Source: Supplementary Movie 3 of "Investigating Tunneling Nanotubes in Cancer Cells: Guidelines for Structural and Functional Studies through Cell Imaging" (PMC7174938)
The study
A review, illustrated with the authors' own recordings, of how to image tunneling nanotubes (TNTs), thin membrane connections between cells that hover above the substratum, and how to distinguish them from other cell protrusions. It uses cultured cell lines including PC12, HBEC-3 and H28.

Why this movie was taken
It is one of three long phase-contrast time-lapses used to show how thin links between living cells come about. H28 cells (human pleural mesothelial tumour line) were grown on glass and filmed with a dry 20x objective on a Leica DMI 6000 video microscope. No treatment is mentioned for this movie. It is a single greyscale panel with no fluorescent marker, so no colour reports a molecule. Scale bar 40 µm. There are 61 frames; no clock is printed and the frame interval is not stated, but the text on the matching figure refers to a time point of 4 h 20 min, so the recording covers hours.

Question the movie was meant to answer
How do the cell's shape and its relation to any neighbour change over time, and how does any thin cell-to-cell link seen in the field arise?

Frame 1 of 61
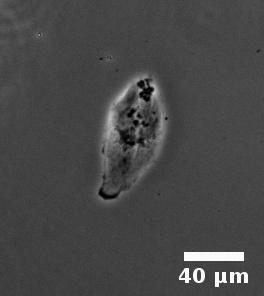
A single H28 cell, from a human pleural mesothelial tumour, lies spread on glass with no neighbour in the field, so it has no partner yet for a thin link. Such a cell normally holds its shape through actin, myosin and adhesions to the substrate, and crawls by polymerising actin at one edge while contracting elsewhere. In other cell types, tunneling nanotubes arise when a protrusion reaches another cell, or when two touching cells move apart and draw out membrane between them. A dividing cell can also leave an intercellular bridge between its daughters, which may look similar. The movie asks which route, if any, operates here; a link would need either an incoming cell or a division.

At present the cell is in interphase or not yet visibly in mitosis: it is flattened and elongated, about 80 by 40 µm, rather than rounded. One narrow end carries a thick, phase-dense curved rim, probably an actin-driven ruffle, which suggests polarity, though one frame cannot show direction of travel. Dense granules cluster at the opposite tip and around the cell centre; they are probably lysosomes, lipid droplets or ingested material, and some central spots could be nucleoli, since the nuclear outline is unclear. No thin protrusion extends from the cell.

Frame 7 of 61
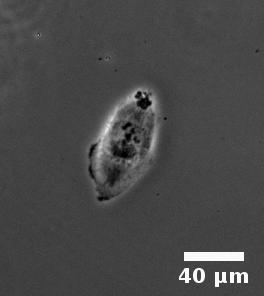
The cell is polarised and pulling its trailing part forward while moving its protrusive activity to a new site. The granule-bearing tip retracts by about 8 µm and the nucleus shifts a similar distance the same way, while the opposite tip barely advances, so the cell shortens to about 75 µm. That pattern fits actomyosin contraction with release of rear adhesions while the front stays anchored, and marks the granule-bearing tip as the rear.

The ruffle at the front tip collapses early, and only small dense rims return there. Late in the interval, a fresh, dark-edged lamella bulges from the flank beside the front, probably a burst of Arp2/3-driven actin assembly that could turn the cell.

The nuclear outline is now clearer and the central spots keep their arrangement as it moves, so they are more likely nucleoli than granules. With the nucleus intact, mitosis is not visible, and no neighbour or thin protrusion has appeared.

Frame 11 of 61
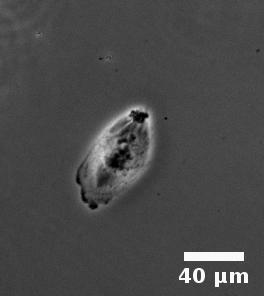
The cell is now crawling as a whole, with its front advancing as well as its rear retracting, which strengthens the polarity inferred earlier. The granule-bearing rear moves about 12 µm forward, with one step larger than the others, as expected if adhesions hold and then release under actomyosin tension. Its granules bunch into a compact plug, and streaks now run from it into the cell body, probably folds or cytoskeletal bundles under tension.

The flank lamella persists and joins the front tip in a broad, scalloped, phase-dense margin that advances roughly 7–8 µm. Actin assembly there, probably Arp2/3-driven, is apparently turning the cell slightly toward that flank. The rear gains on the front, so the cell shortens to about 72 µm.

The central spots now change spacing, so my nucleolus reading is less secure: some may be granules lying over the nucleus, or the nucleus may be rotating. The cell remains spread, with no visible mitosis, neighbour or thin link.

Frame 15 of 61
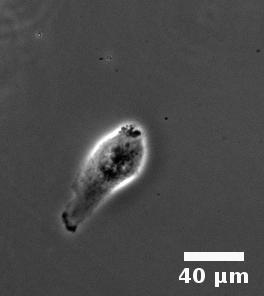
The cell has resolved two competing protrusions into one and is elongating behind it. The broad front splits into a flank lobe and a tip lobe; the flank lobe then fades while the tip gathers a dense crescent ruffle. The tip advances about 20 µm, mostly late and fastest at the end, while the granule-bearing rear gains only about 11 µm and slows, so the cell lengthens to about 80 µm. Actin assembly, probably Rac-Arp2/3 driven, is likely concentrated at the tip while contraction suppresses the sides. The heading still tilts toward the flank side, but the flank lamella itself did not last.

The body thickens and its sides draw in, as its brighter phase halo suggests. The central dark material follows by only about 7 µm, so the nuclear region lags behind the front. Its separate dark spots lose their arrangement and run together into a coarse mass in the last two frames. They could be nucleoli dispersing as the cell nears mitosis, but a thickening body with overlying granules would blur them too. A dark streak reaches into the extension, perhaps cytoplasm flowing forward.

This neck is over 10 µm wide and ruffle-tipped, a motile front rather than a nanotube; no neighbour or visible mitosis has appeared.

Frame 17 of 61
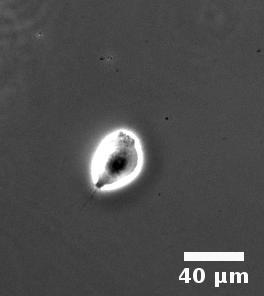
The cell has abruptly given up its front and rounded up, most probably on entering mitosis. The leading ruffle first breaks into a dark, granular patch while the neck narrows. The whole extension then collapses within one frame interval, with the former front retreating about 30 µm while the granule-bearing end barely moves. The cell is now about 43 by 32 µm, and its intense phase halo shows that it has become much thicker. In other cells, Cdk1 activity and Ect2-RhoA signalling drive such rounding through adhesion loss, cortical myosin tension and osmotic pressure.

The central dark material gathers into one compact mass, which could be condensing chromosomes, but thickness and overlying granules also darken this region. Stress-induced contraction or early death remains possible, though no blebbing is visible.

Faint threads, up to about 20 µm long, mark the abandoned front. They are probably retraction fibres still attached to the glass, not nanotubes, since no neighbour lies at their far ends. The thickening seen earlier may have been early rounding rather than migration alone.

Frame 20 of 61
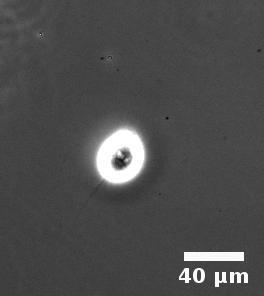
The cell is completing its rounding, most likely as a mitotic cell whose cortex is tightening evenly under actomyosin tension while internal pressure rises. Most of the change comes in the first step: the tapered former front and the granular rear end are drawn in, leaving only a small dark remnant at the front that is gone one frame later. The outline shrinks to about 37 by 32 µm, halo included, and then barely changes, so the cell seems to have reached a stable rounded state. No blebs appear, which argues against apoptosis without excluding it.

The compact dark centre, which I suggested could be condensing chromosomes, is safer read as thick cell body framed by the halo. Bright spots newly visible inside it may be vesicles or refraction, and no metaphase plate can be made out.

The front-side threads stay on the same line as the cell edge withdraws several micrometres along them, supporting retraction fibres rather than nanotubes. In other cells, such fibres help orient the spindle and guide respreading.

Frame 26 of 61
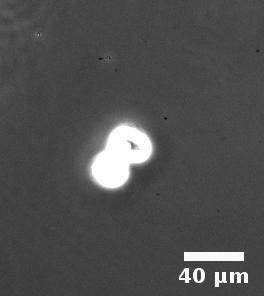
The cell is dividing, which settles the earlier question: the rounding was mitotic, not stress or early death. It holds its near-spherical shape for most of the interval, then pinches into two similar lobes within one frame step, as expected when anaphase signals activate RhoA at the equator and a ring of actin and myosin II contracts. The pair then lengthens to about 47 µm, while the waist narrows only from roughly 21 to 18 µm, halo included. The halo hides the true furrow, so abscission cannot be judged.

The daughters separate along the line of the abandoned front-side threads, which fade before furrowing. This fits retraction fibres orienting the spindle, though the old long axis could act similarly. A brief split in the dark centre precedes cleavage, but I cannot identify it as chromosomes.

The front-side daughter's dark centre disappears into glare, so it is probably rounder or taller than its sister. The cell has now made its own neighbour, and any early link would probably be a cytokinetic bridge.

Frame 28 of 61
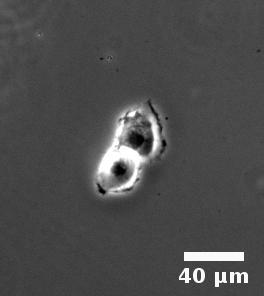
The daughters are leaving mitosis and respreading, as Cdk1 activity falls and cortical tension relaxes while integrin adhesions and Rac-Arp2/3 actin assembly presumably return. The rear-side daughter goes first: its halo opens and small dark protrusions, early ruffles or possibly blebs, appear on its outer edge while its sister is still round. One frame later both are flattening, and the pair lengthens from about 47 to nearly 70 µm. The front-side daughter keeps more halo, supporting my inference that it was taller. That it lags argues against the old front-side threads giving it a head start.

Dark, ruffled margins form mainly at the outer poles and along one shared flank, away from the contact. In other cells, such polar traction pulls sisters apart and thins the bridge between them, but its effect on abscission varies: high bridge tension delays cutting in HeLa cells (PMC9730121), whereas force can drive an alternative abscission in fibroblasts (PMC5823655). Each daughter now has one compact dark centre, probably the nuclear region with overlying granules.

The daughters still abut broadly; a midbody could be hidden there, but no thin link is visible.

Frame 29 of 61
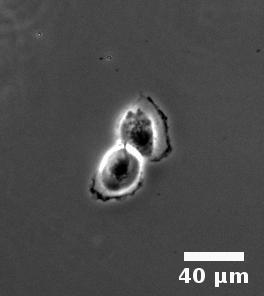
The daughters are now joined by what is probably the cytokinetic bridge, the first candidate thin link in this movie. As their glare recedes, a dark strand roughly 1–2 µm wide crosses the bright gap between them for about 5 µm and runs into both cell bodies. It lies where the furrow closed and no protrusion was seen reaching across, so division is its likeliest origin. It may have been present but hidden earlier, so the broad contact I described was partly halo. In other cells, such a bridge holds bundled microtubules and a midbody until ESCRT-III cuts it; neither is resolved here, and a membrane fold remains possible.

Both daughters keep respreading. The front-side daughter catches up, extending a scalloped, ruffled margin around its outer pole, while its sister broadens its flank lamella. The pair lengthens only to about 76 µm, but this outward protrusion, probably Rac-Arp2/3 driven, could soon stretch the bridge.

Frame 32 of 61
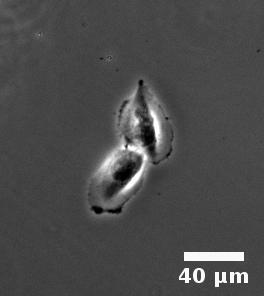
The daughters are polarising away from each other, but the force goes into lengthening their bodies rather than stretching the bridge. The pair grows from about 76 to 92 µm as both outer poles advance 8–9 µm. The rear-side daughter makes most of its advance in the first step, drawing out a tapered, dark-tipped process, while its original flank ruffle thins and a lamella spreads along the opposite flank. The front-side daughter advances later and gathers its scalloped margin into thick ruffles at its outer pole, probably by concentrating Rac-Arp2/3 activity there as new adhesions form. The dark bodies elongate, and the remaining halo retreats mainly to one side as the cells flatten.

The presumed cytokinetic bridge persists in place, still only a few micrometres long, so the stretching I anticipated has not begun. A dark knot appears at its rear-side end, perhaps a membrane fold or small ruffle; phase contrast cannot identify it as a midbody. Abscission is not visible, and neither daughter has sent a new protrusion across the gap.

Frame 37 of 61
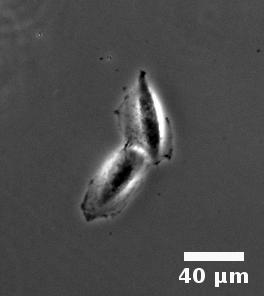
The daughters keep pulling outward while their inner ends stay put, so outward traction is still lengthening the cells rather than the link. The pair grows from about 92 to 106 µm, more slowly per frame than before. The front-side daughter narrows its blunt outer pole to one corner, where ruffles thicken and thin repeatedly, probably bursts of Rac-Arp2/3 actin assembly. The rear-side daughter's tapered tip creeps forward, then makes over half of its roughly 6 µm gain in the last step. Its body becomes a long spindle and its outer flank lamella narrows, while small spikes edge the opposite one; microtubules and contractile actin may be aligning along its axis.

The short link remains a few micrometres long, but it changes from one upright strand to what looks like two, then a single oblique one. This weakens my bridge reading: short membrane folds or adherent fibres fit too, and a true bridge could lie hidden in the contact. Abscission and nanotube formation are still not visible.

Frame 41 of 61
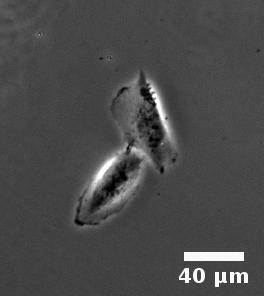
The rear-side daughter is switching from a spindle pulled along one axis to a flatter cell spreading sideways. Its outer tip stalls and thins, losing its dark knob. The flank on the link's side goes from small spikes to a dense ruffle and then a smooth, fan-shaped lamella, probably as Rac-Arp2/3 actin assembly shifts there. The compact dark body opens into a broader, mottled mass of granules, as expected if the cell is thinning and its organelles are spreading out. Its far inner corner also creeps about 6 µm past its sister, so its inner end is no longer stationary.

The front-side daughter stays narrow and continues outward by about 6 µm, with repeated ruffling at its leading corner. The pair lengthens only to about 109 µm.

The oblique link persists and becomes clearer, reaching perhaps 8 µm. It again looks paired, then forked, which suggests folds or several adherent fibres, though a residual cytokinetic bridge among them remains possible. Still short and beside a broad contact, it does not yet resemble a nanotube.

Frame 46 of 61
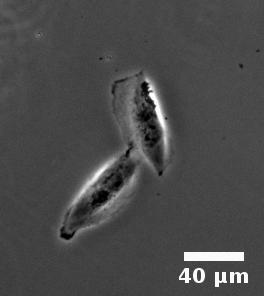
The front-side daughter is becoming a narrow, directed migrating cell. Its leading corner advances about 12 µm, mostly in the second half of the interval, while its side ruffles fade and a dense cap gathers at the tip. Rac-Arp2/3 actin assembly is probably focused there, with contraction narrowing the flanks. Its inner end tapers toward its sister but is not released.

The rear-side daughter hardly travels. Its flank lamella changes from a rounded fan to an angular sheet with a straight edge between the old tip and a ruffled corner, suggesting tension between adhesion sites. The opposite small lamella thins and draws in. Its granular body narrows again, so the broad spreading I described was partial and partly reversible.

The pair lengthens to about 121 µm, yet the link gains little, reaching perhaps 9–10 µm. It looks paired midway, then becomes a single, knotted strand merging with the tapering inner end. A taut membrane fold or residual bridge both fit; the adjoining contact persists, and neither abscission nor a nanotube is visible.

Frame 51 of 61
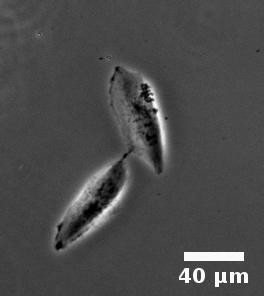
The daughters are separating fully, leaving one strand as their only visible connection. The front-side daughter's outer tip advances steadily by about 9 µm while its inner shoulder withdraws, opening a clear gap by frame 49 where the adjoining contact had been. Its flank lamella also draws in, making it a tight spindle, probably through actomyosin contraction behind a Rac-Arp2/3-driven tip.

The strand gains little, reaching about 11 µm, because the cell's inner end tapers into it. It is straighter and mostly single, though faintly forked at the sister, and its dark knot persists. This strengthens my residual-bridge reading over short folds: the knot could be a midbody, although phase contrast cannot distinguish that from membrane or cytoplasm. No protrusion formed this link; it emerged as dividing sisters parted. Its height above the glass remains unknown.

The rear-side daughter stays largely anchored. Its straight outer edge collapses to one pointed corner, and a grey, granule-poor area appears behind it. This is more likely thickening cytoplasm than the nucleus, because an oval zone with a few dark, nucleolus-like bars lies toward the cell's inner end. Abscission is not visible.

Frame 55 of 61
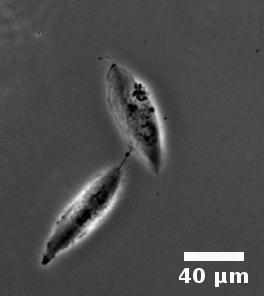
The front-side daughter is now drawing the bridge out into a true thread. Its outer tip advances about 13 µm, fastest at first, and its inner end finally follows, slimming the cell into a tight spindle. The pair reaches about 138 µm and the strand about 14–15 µm, so the stretching I anticipated at frame 29 has arrived.

Almost all the new length forms between the front-side daughter and the knot, where a thick taper thins to a smooth filament. The knot rounds up but stays a few micrometres from its sister. A compact bulge held in place between a long and a short arm fits a midbody better than moving cargo, though a membrane varicosity remains possible. In HeLa cells, tension on the bridge delays ESCRT-III cutting (PMC9730121); no break is visible here.

The rear-side daughter acts as the anchor, its flank smoothing into a lens shape. The dense granules near its outer end draw together into a compact rosette, resembling the cluster the mother carried at her rear. The dark bars further in keep their arrangement, as nucleoli would, which supports placing the nucleus toward the cell's inner half.

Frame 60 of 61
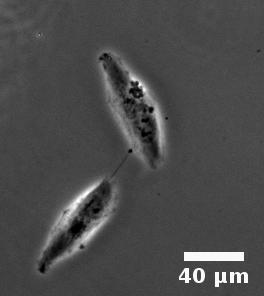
Both daughters now travel apart, and the link lengthens into a thin, nearly uniform thread, from about 15 to 25 µm, mostly over the last three steps. Much of this comes from the front-side daughter's inner end letting go: it retracts about 11 µm while the outer tip gains only 6, so the cell shortens and its inner end becomes blunt. Rear contraction is probably outpacing protrusion, with membrane from the cell body feeding the thread.

The rear-side daughter is no longer only an anchor. It forms a dark, ruffled cap, advances that tip roughly 9 µm and narrows into a spindle as its opposite end withdraws.

The knot moves about 2–3 µm toward the sister's edge, mostly in the last step, and the short arm is no longer distinguishable within the halo. If that arm is merely hidden, the bridge is intact with very unequal arms. If it has been cut, a midbody would normally go with the other, front-side daughter, since one-sided abscission leaves it to the cell opposite the cut (PMC6174351). The thread stays straight without recoil, so it is probably still held at both ends, by the sister or by the glass. It now looks like a nanotube, but division made it; cytoplasmic continuity remains untested.

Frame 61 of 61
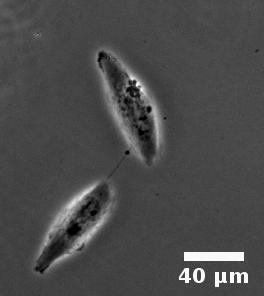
The daughters keep drifting apart, but in this last step the thread moves rather than stretches. Relative to the glass, the knot shifts just over 1 µm toward the front-side daughter, whose inner end withdraws about 2 µm, so the thread stays near 25 µm. The shift undoes part of the knot's previous move toward its sister and returns it close to where it lay two frames earlier. It is therefore better read as a small wobble than as the knot being carried off. The knot now stands slightly clear of its sister's edge. The short arm may still be hidden in the halo, or may have been cut, but the thread is straight and not recoiling, so neither is shown.

Both outer tips creep forward about 1.5 µm, and the front-side tip broadens into two dark knobs, probably ruffles or adhesion-rich corners. The rear-side daughter's trailing end retracts further, consistent with migration.

Overall, this link came from division: probably a cytokinetic bridge stretched by migrating sisters, with no protrusion reaching across. Complete abscission and open cytoplasmic continuity both remain unproven.

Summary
An H28 cell crawls by extending a ruffled front, probably through Rac-Arp2/3-driven actin assembly, and pulling in its rear by actomyosin contraction. The frame interval is unstated, so I give times as frames.

From frames 1 to 15 one cell migrates, redirects its protrusion and lengthens behind a single front. By frame 17 it has given up that front and rounded, leaving threads that are probably retraction fibres. It is stably round by frame 20 and cleaves at frame 25, confirming that the rounding was mitotic. The daughters begin respreading at frames 27–28, as mitotic cortical tension presumably relaxes.

At frame 29 a short strand, probably the cytokinetic bridge, is visible between them. Until about frame 46, outward traction mainly lengthens the cells. The adjoining contact opens by frame 49, leaving the strand alone. From frames 51 to 61 the front-side daughter pulls away and its inner end withdraws, while the strand lengthens from about 11 to nearly 25 µm as a straight, knotted thread.

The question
The movie answers the question partly. It shows clearly that one polarised cell rounds (frames 15–20), divides (frame 25), and yields sisters that spread and separate. No other cell arrives, and no protrusion is seen reaching across to form the link. The link appears where the furrow closed (frame 29) and is drawn out as the sisters part (frames 49–60), so division followed by separation is its best-supported origin.

Its identity is less certain. It looked paired or forked in frames 37–46, so membrane folds or adherent fibres may have contributed. Phase contrast cannot show its height above the glass, a midbody, abscission or cytoplasmic continuity. Its nanotube-like appearance is therefore not proof of a nanotube.

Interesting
First, the knot stays within about 5 µm of one place on the glass, near the rear-side daughter, while nearly all new thread forms on the other side (frames 47–61). It could be a midbody on a bridge with unequal arms. A cut on the short arm would normally leave a midbody to the front-side daughter (PMC6174351), yet the knot does not travel with her, so that arm is probably intact or the knot is stuck to the glass. I am moderately confident in the asymmetry, less in the identity. Tubulin alone would not settle it, because the longer H28 nanotubes also contain tubulin (PMC11035862); live MKLP1 and CHMP4B markers, plus photobleaching or dye transfer, would test this.

Second, the front-side daughter resumes roughly the mother's heading, along the line of the abandoned threads (frames 17–61). In other cells retraction fibres keep a memory of interphase shape and guide respreading (PMC7614879); they may preserve migration direction too, though the old cell axis could do so. Confidence is low from one division; laser-cutting fibres or using micropatterns across many divisions would help.

Third, the mother's rear granule cluster appears to pass mainly to the rear-side daughter, where a similar cluster re-forms near the outer end (frames 1, 17, 40 and 55), suggesting position-dependent inheritance. Confidence is moderate to low because rounding obscured the granules. They may also be ingested or surface-bound debris, since similar dark particles drift through the medium in a companion H28 recording. Lysosome, lipid and membrane dyes, tracked through mitosis, could identify and quantify them.

